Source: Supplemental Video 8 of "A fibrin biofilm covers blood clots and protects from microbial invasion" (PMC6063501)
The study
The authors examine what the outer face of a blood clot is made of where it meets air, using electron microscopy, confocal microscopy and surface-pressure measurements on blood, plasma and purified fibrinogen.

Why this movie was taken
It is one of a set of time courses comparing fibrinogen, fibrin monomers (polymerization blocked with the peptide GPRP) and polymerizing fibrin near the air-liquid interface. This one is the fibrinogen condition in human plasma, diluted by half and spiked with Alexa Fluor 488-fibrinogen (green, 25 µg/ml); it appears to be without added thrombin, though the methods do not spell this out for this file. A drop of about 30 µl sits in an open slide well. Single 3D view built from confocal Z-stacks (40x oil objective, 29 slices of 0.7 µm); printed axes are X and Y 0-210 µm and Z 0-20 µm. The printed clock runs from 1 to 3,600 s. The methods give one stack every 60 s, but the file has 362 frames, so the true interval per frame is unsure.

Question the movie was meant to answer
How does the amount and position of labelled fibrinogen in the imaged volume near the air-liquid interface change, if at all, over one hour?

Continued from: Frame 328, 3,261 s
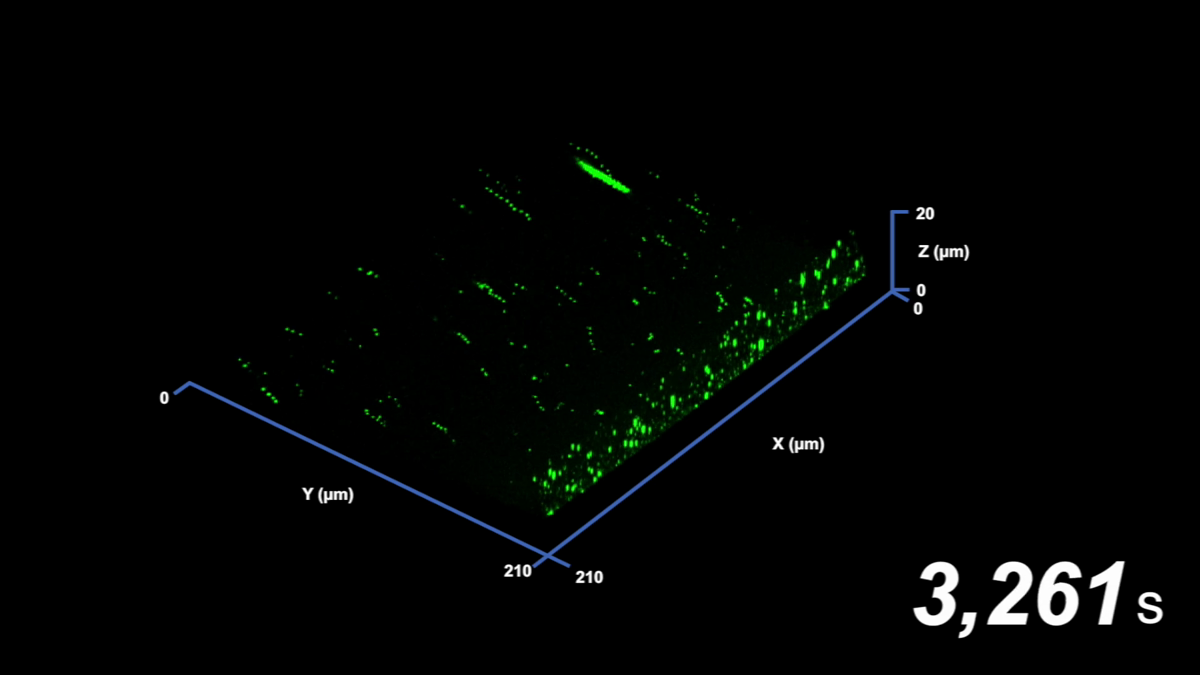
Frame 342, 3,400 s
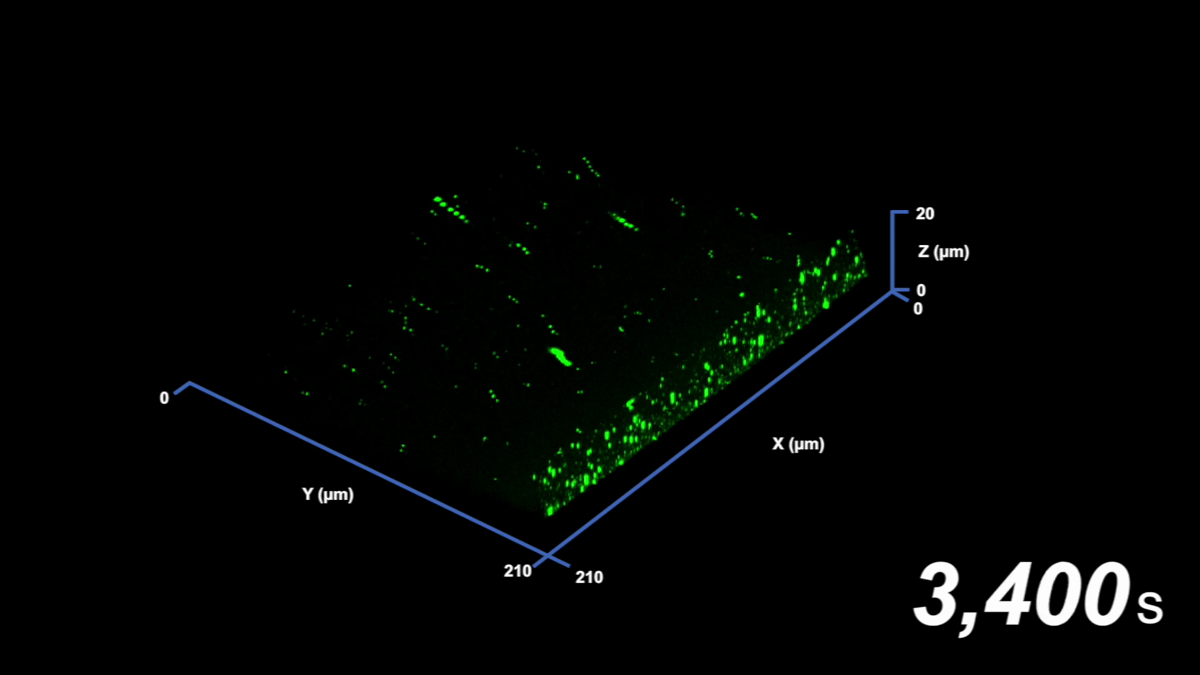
Attached fibrinogen increases again along the air-facing edge, while the haze in the plasma stays low. Fine specks and some faint diffuse signal return modestly by 3,330 s and more clearly by 3,400 s, among brighter aggregates that keep their positions relative to each other. All shift together by about 1 µm, reversing much of the earlier depth shift, so part of this recovery is probably the lower fringe of the layer coming back into the imaged depth. Some of the fine specks could still be newly captured. The diffuse signal returns only between and just behind the specks; deeper in the drop it does not recover, so its earlier loss was not simply undone by the shift.

The plasma remains fluid. The long bright body is gone by 3,330 s, presumably carried out of the field. A smaller body then has a likely beaded counterpart about 55-60 µm further from the near X edge by 3,400 s, somewhat under 1 µm/s. A large mid-field body at 3,400 s may correspond to a bright speck about 27 µm nearer that edge, a slower pace that again suits layered flow, though their sizes differ. No fibres form.

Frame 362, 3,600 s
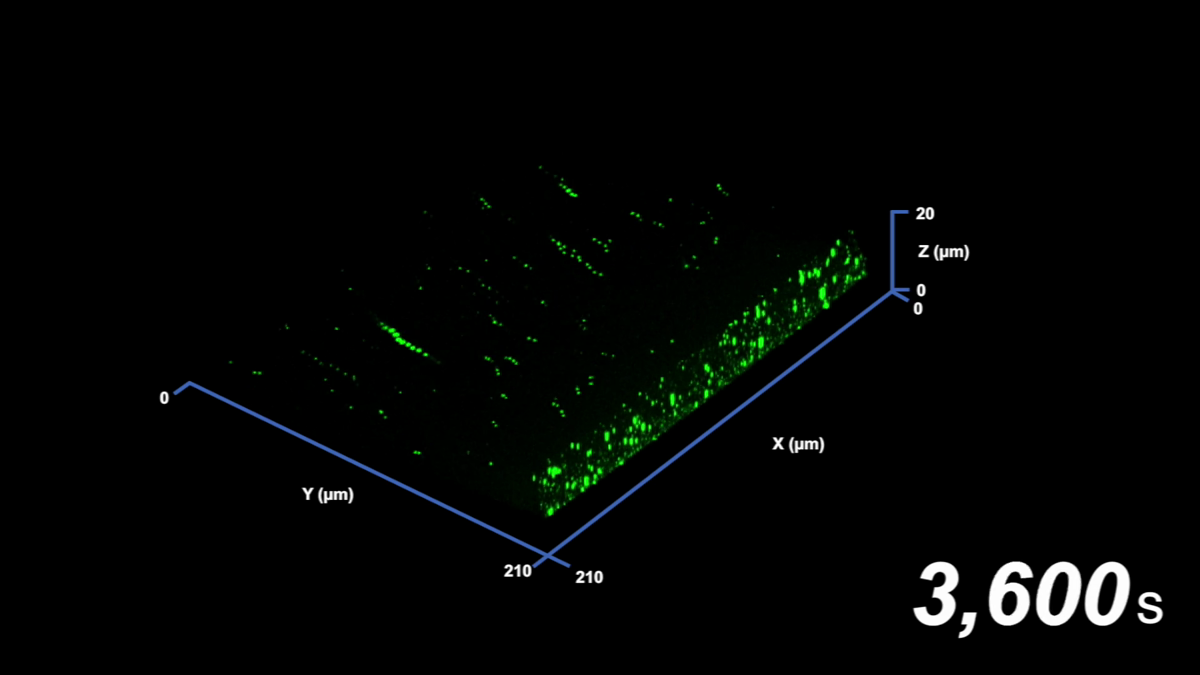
Attached fibrinogen ends the hour more abundant than before the haze collapsed: its signal is about a quarter higher than at 3,051 s, and its specks fill an upright strip as tall as the imaged depth. Along the near X edge, brighter aggregates keep their places while fine specks increase, and a clump appears near the X = 210 corner, newly captured or exposed. The diffuse signal in the plasma does not recover further. Dark gaps remain between the specks, unlike the continuous sheet that fibrin monomers form on the same side in the study's companion plasma movie.

Liquid plasma still carries the other aggregates away. The mid-field body is gone by 3,470 s. A cluster beside the held zone toward X = 0 appears then but is gone by 3,570 s, so proximity alone does not ensure capture. A large beaded body arrives by 3,570 s, probably smeared by flow.

Over the hour, fibrinogen accumulates as attached aggregates along one edge without forming visible fibres. Adsorption at the air boundary is plausible, but the boundary is not marked, and a moving drop surface could mimic part of that gain.

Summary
In liquid plasma, fibrinogen stays soluble until thrombin cleaves it, but it can adsorb where plasma meets air. At 1 s the volume holds a few dozen aggregates and no visible film. Two aggregates at opposite ends of the near X edge (Y = 210) are held from about 71 and 141-210 s, sliding together and slowing over the first 20 minutes, as if on a settling surface. Free aggregates increase after about 579 s. By 1,187 s two populations are clear. Those along the edge keep their spacing, while others drift away from it at roughly 0.2-0.9 µm/s, leaving dotted trails during the Z scan. The attached population grows to the end, from about 15 specks at 838 s to 60 at 1,606 s and over 100 by 2,932 s, and fills an upright strip as tall as the imaged depth. A diffuse signal in the plasma behind that strip follows another course: it appears near 700 s, peaks between about 1,885 and 2,374 s, retreats toward the edge, and falls to about a fifth of its peak by 3,191 s, most steeply around 3,121 s. No fibre network appears, and continued drift shows that the bulk plasma has not gelled. Evaporation or surface tension probably drives the flow.

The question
The movie answers this partly. Labelled fibrinogen does accumulate, as attached aggregates along one edge, throughout the hour. The study's companion movies show an upright protein sheet on the same side, so this edge is probably the air boundary, though nothing here marks it. Diffuse fibrinogen rises and then falls, so total signal is not a simple measure of build-up. By eye, fibrin monomers in plasma form a bright continuous sheet there within the hour and purified fibrinogen a fainter one, while fibrinogen in plasma leaves separate specks with dark gaps. Brightness cannot be compared strictly, because display settings may differ. A moving drop surface could mimic part of the gain.

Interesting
1. Aggregates and haze part ways: from about 2,400 s attached aggregates keep increasing while haze fades, first deeper in the drop and last beside the edge. Held aggregates do not dim, and a common shift of only 1-2 µm in depth accompanies the steepest loss, so focus alone is a poor explanation. Dissolved tracer could be bleaching, aggregating or being captured. Confidence in the divergence is high; in the cause, low. Bleaching controls, surface tracking by reflection and calibrated intensity would test it.

2. Build-up is slow. At plasma concentrations, protein should reach a fresh surface within seconds to minutes, so growth over tens of minutes could mean fibrinogen replacing albumin, multilayer growth, aggregate capture or a moving surface. Confidence in the slow signal is moderate; in the cause, low. Purified fibrinogen with or without albumin, in a humidified sealed chamber, would separate these.

3. Capture is selective. Some aggregates stay for many minutes while neighbours pass, and tracked bodies move away from the edge, so flow at this depth does not itself deliver them to it. Attachment sites and return flow at other depths could explain this. Confidence is high for attachment, low for layering. Fast single-plane tracking at several depths and photobleaching recovery would test both.

